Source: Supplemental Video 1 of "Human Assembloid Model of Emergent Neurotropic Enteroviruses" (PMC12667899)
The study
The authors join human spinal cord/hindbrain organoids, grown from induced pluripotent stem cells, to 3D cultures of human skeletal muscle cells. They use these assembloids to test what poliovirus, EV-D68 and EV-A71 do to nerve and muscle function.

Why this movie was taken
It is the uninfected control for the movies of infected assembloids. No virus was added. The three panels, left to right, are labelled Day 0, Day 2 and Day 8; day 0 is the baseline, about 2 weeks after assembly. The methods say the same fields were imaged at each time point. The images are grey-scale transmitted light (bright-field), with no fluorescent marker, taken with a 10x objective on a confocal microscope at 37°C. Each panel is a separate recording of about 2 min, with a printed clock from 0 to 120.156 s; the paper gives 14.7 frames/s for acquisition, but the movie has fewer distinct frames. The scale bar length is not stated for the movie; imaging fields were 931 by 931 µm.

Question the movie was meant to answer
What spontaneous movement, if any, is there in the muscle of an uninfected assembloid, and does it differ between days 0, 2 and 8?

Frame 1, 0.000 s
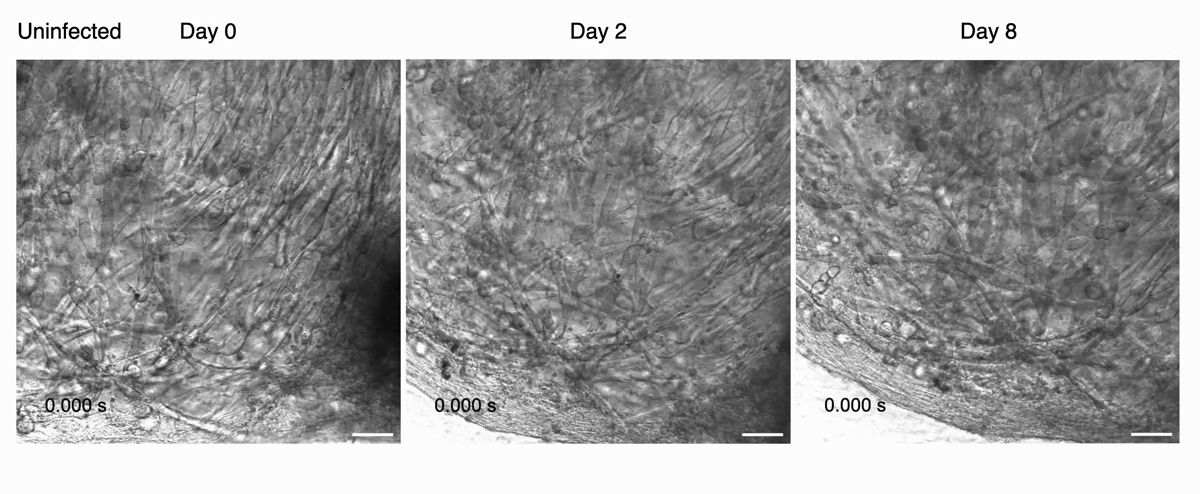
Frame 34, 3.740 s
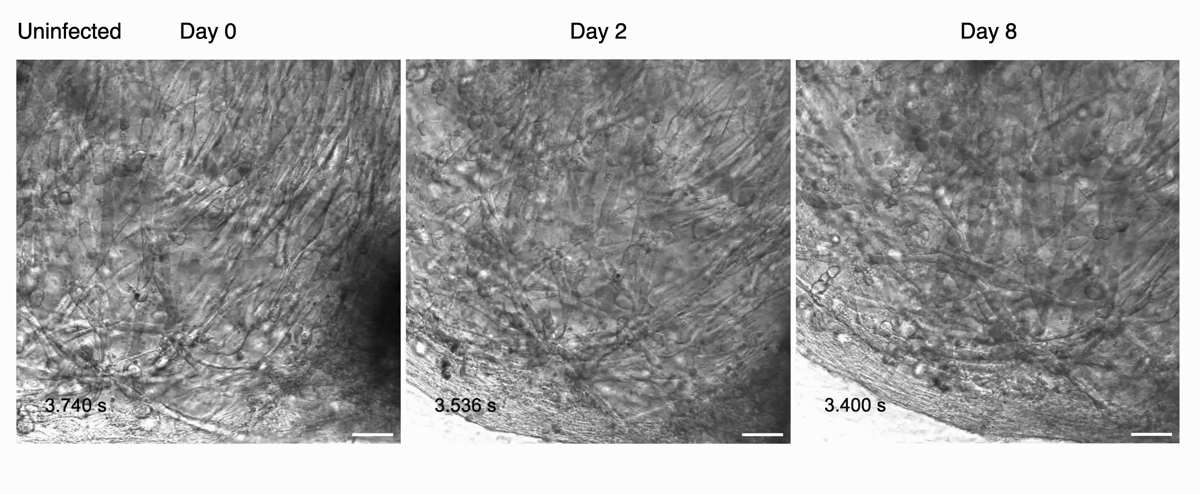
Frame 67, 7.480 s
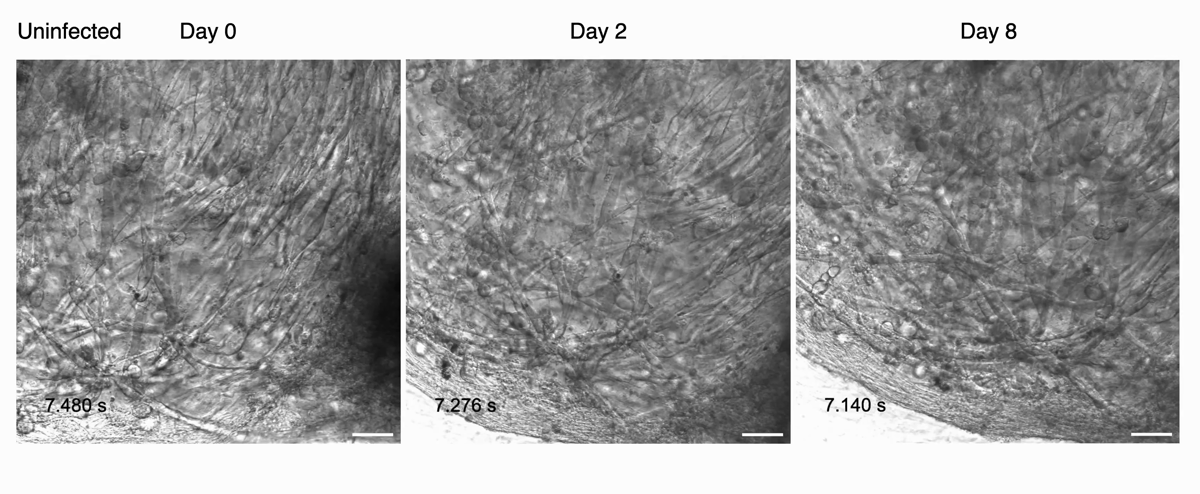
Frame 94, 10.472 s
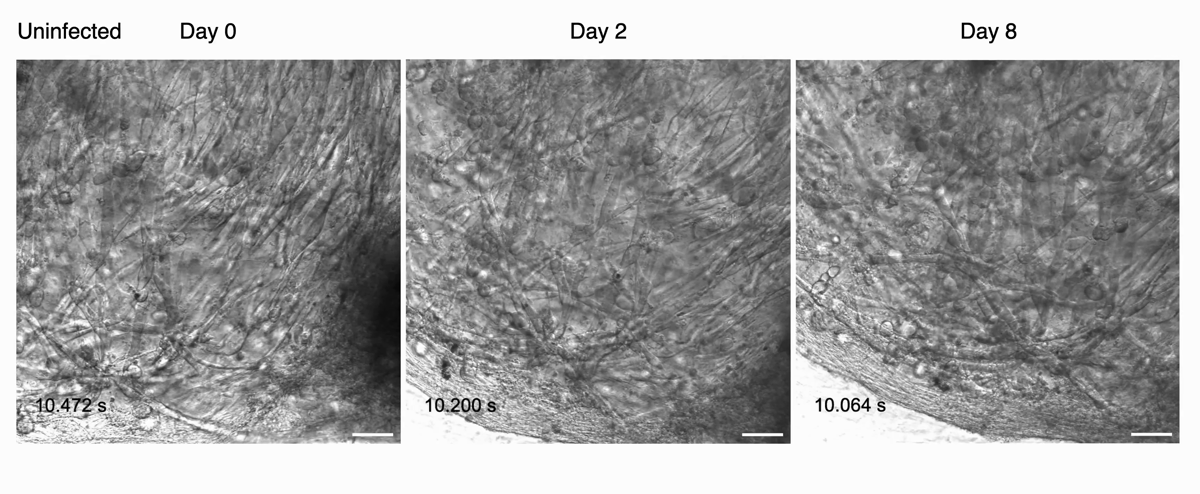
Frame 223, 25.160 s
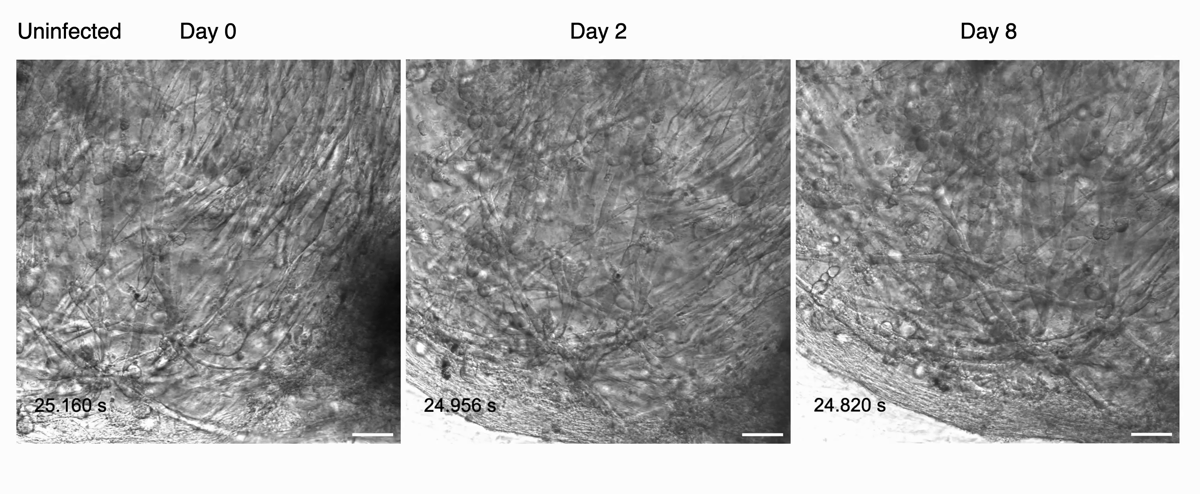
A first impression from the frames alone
A regular beat lengthens its interval to about double, at constant stroke, then stops. Measured in the notes: the strand beats at nearly 2 per second at the start, then about 1.75, 1.65, 1.45, 1.3 and about 0.9 per second. It stops after the beat at 86.2 s, with strokes still close to 3 µm. The slowing is steepest just before the stop. Established knowledge: contractile fatigue or falling calcium release would normally shrink the stroke, while an oscillator losing its depolarising drive can lengthen its period at full amplitude and then fall silent. Inference: a single pacemaking source, either a motor neuron near its firing threshold or a self-exciting fibre, crosses an excitability threshold during the recording. The way the period grows could help to distinguish a slowly building outward or adapting current from random failure of transmission, which should drop single beats and leave the underlying interval unchanged.

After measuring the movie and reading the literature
Muscle strand's beat slows, then stops, full strength
In one lab-grown human nerve-muscle tissue, one strand of muscle twitched at a rate that fell from about 1.8 to 1 beat per second over 80 seconds and then went silent, while its twitches stayed as large as before.

What cannot be decided comes first. There is no blocker, electrode or calcium signal for this field, so the cause is untested, and this is one bout in one strand.

What is seen is clear. A small strand inside the border of an uninfected Day 8 assembloid twitches at 1.84 Hz, holds about 1.67 Hz between 29 and 47 s, then slows increasingly to about 1 Hz. Of 129 fitted beats, the last comes at about 86.4 s, and the strand is then still to the end. The beat is near the sampling limit, so I used the printed clock's uneven times; the stated rates beat their aliases to 78 s, and the twitch has a fast rise and slower fall. After 78 s the spectral test is weak, but single beats are visible.

Twitch size does not fall in any of five blocks (for example 2.5 to 2.8 um), which argues against contractile fatigue. Dropped beats on a fixed clock are also disfavoured: 31 of 34 intervals after 60 s avoid 0.55 and 1.10 s, far more than simulated dropping gives. The last five intervals scatter, so occasional drops on a slowing clock remain possible.

The reader's stronger idea, a threshold where the period diverges, is not established. Several laws fit equally, and the plateau fits no simple one. A firing source losing drive or adapting is the best broad account. It may be a neuron, a small circuit or a fibre. Curare sensitivity of a related assembloid leans to nerve. A field-wide cause was not tested on Day 8, though opposite drifts in the Day 0 field argue against it there.

Repeats are thin. One Day 0 strand goes from about one beat a second to one every 2 s and stops near 100 s without smaller twitches, but dropped beats could explain part of that. None of three other movies showed the pattern. Three other Day 0 blocks and a pre-infection PV area sped up instead, so slowing is not the rule. The automatic search missed some rhythms visible by eye, so its absences count little.

Figure 1D shows bouts that begin and end, but the paper plots event counts, not intervals, and a quarter-field trace hides this slowing. Human motor units are known to fire more slowly as they stop. What remains new is a clean beat-by-beat example in an assembloid: a new case of a known kind, of modest interest.

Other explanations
1. Dropped beats on a fixed clock. Test run: 0.91 of late intervals are off the multiples of 0.55 s, where simulation gives at most 0.44 (97.5th centile, half of beats dropped). With a 0.60 s base the observed fraction is 0.56, still above 0.44. Main cause: about 3%. Drops on top of a slowing clock are possible.
2. Contractile fatigue or falling calcium release: predicts shrinking twitches; none of 5 blocks shrinks. About 3%.
3. Alias: rejected to 78 s by clock-resolved fits and by waveform. Under 2%. It was a real trap on Day 0, where ridges fold at about 2.2 Hz.
4. Common temperature, medium or focus change: on Day 0 some strands sped up while another slowed, which speaks against it there. No steady control strand was established on Day 8, so it is not tested in that recording. About 7%.
5. Network rhythm winding down, rather than one cell: about 15-20%; not separable here, and included in the broad account above.

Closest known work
NEAREST OPENED: PMC4231945, human motor units in spasms after spinal cord injury stop at lower rates (5.4 Hz) than they start (7.1 Hz). Same: firing is slower when it stops. Differs: in vivo, faster, short spasms, electrical recording.
PMC12590865 (opened): human spinal cord/muscle assembloid; curare stops contractions, muscle-only spheroids are still. Same type of tissue; no within-bout rate in the passages read.
PMC12667899 (source, opened): bouts visible in Figure 1D, rate drift not measured.
PMC4273590 (opened): fibrillation from spontaneous sodium-channel activation in denervated fibres; no slowing law in the passages read.
PMC4337710 (abstract only): human muscle bundles contract spontaneously.
Recalled, not tested: textbook electromyography says fibrillation potentials can slow and stop abruptly.
LEFT AS NEW: the beat-by-beat description of one slow-then-stop bout at constant twitch size in an assembloid. My search was limited to ten title/abstract queries.

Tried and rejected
Alias as the cause of the Day 8 slowing (rejected). One smooth phase model to the stop: fits poorly after 70 s (R2 0.44 at 70-78 s, 0.66 at 78-87 s), so beat times were freed and seeded by eye. Naming one divergence law (not possible). Claim that late irregularity rises: variation 3% at 60-70 s but 9% at 30-50 s and 12% at 78-87 s, and timing error is comparable, so not claimed. Panel-mean spectra as a repeat test (mix strands; the EV-A71 Day 8 panel has failed displacements). First Day 0 clock reading (false jumps), redone; PV clock still rough. Constant 1.5 Hz lines in Day 8 blocks lie on the printed clock. Day 0 second strand: prominent peaks at 0.9 s, then 1.1-1.4, then about 2 s before silence at about 100 s, prominence 1.4 to 1.6 um; but 1.6-1.8 s gaps also occur early and last intervals are about twice the first, so dropped beats are not excluded there. Match to Figure 1D traces inconclusive. Checks (no output) and 37 (syntax error) were rerun as 33 and 39.

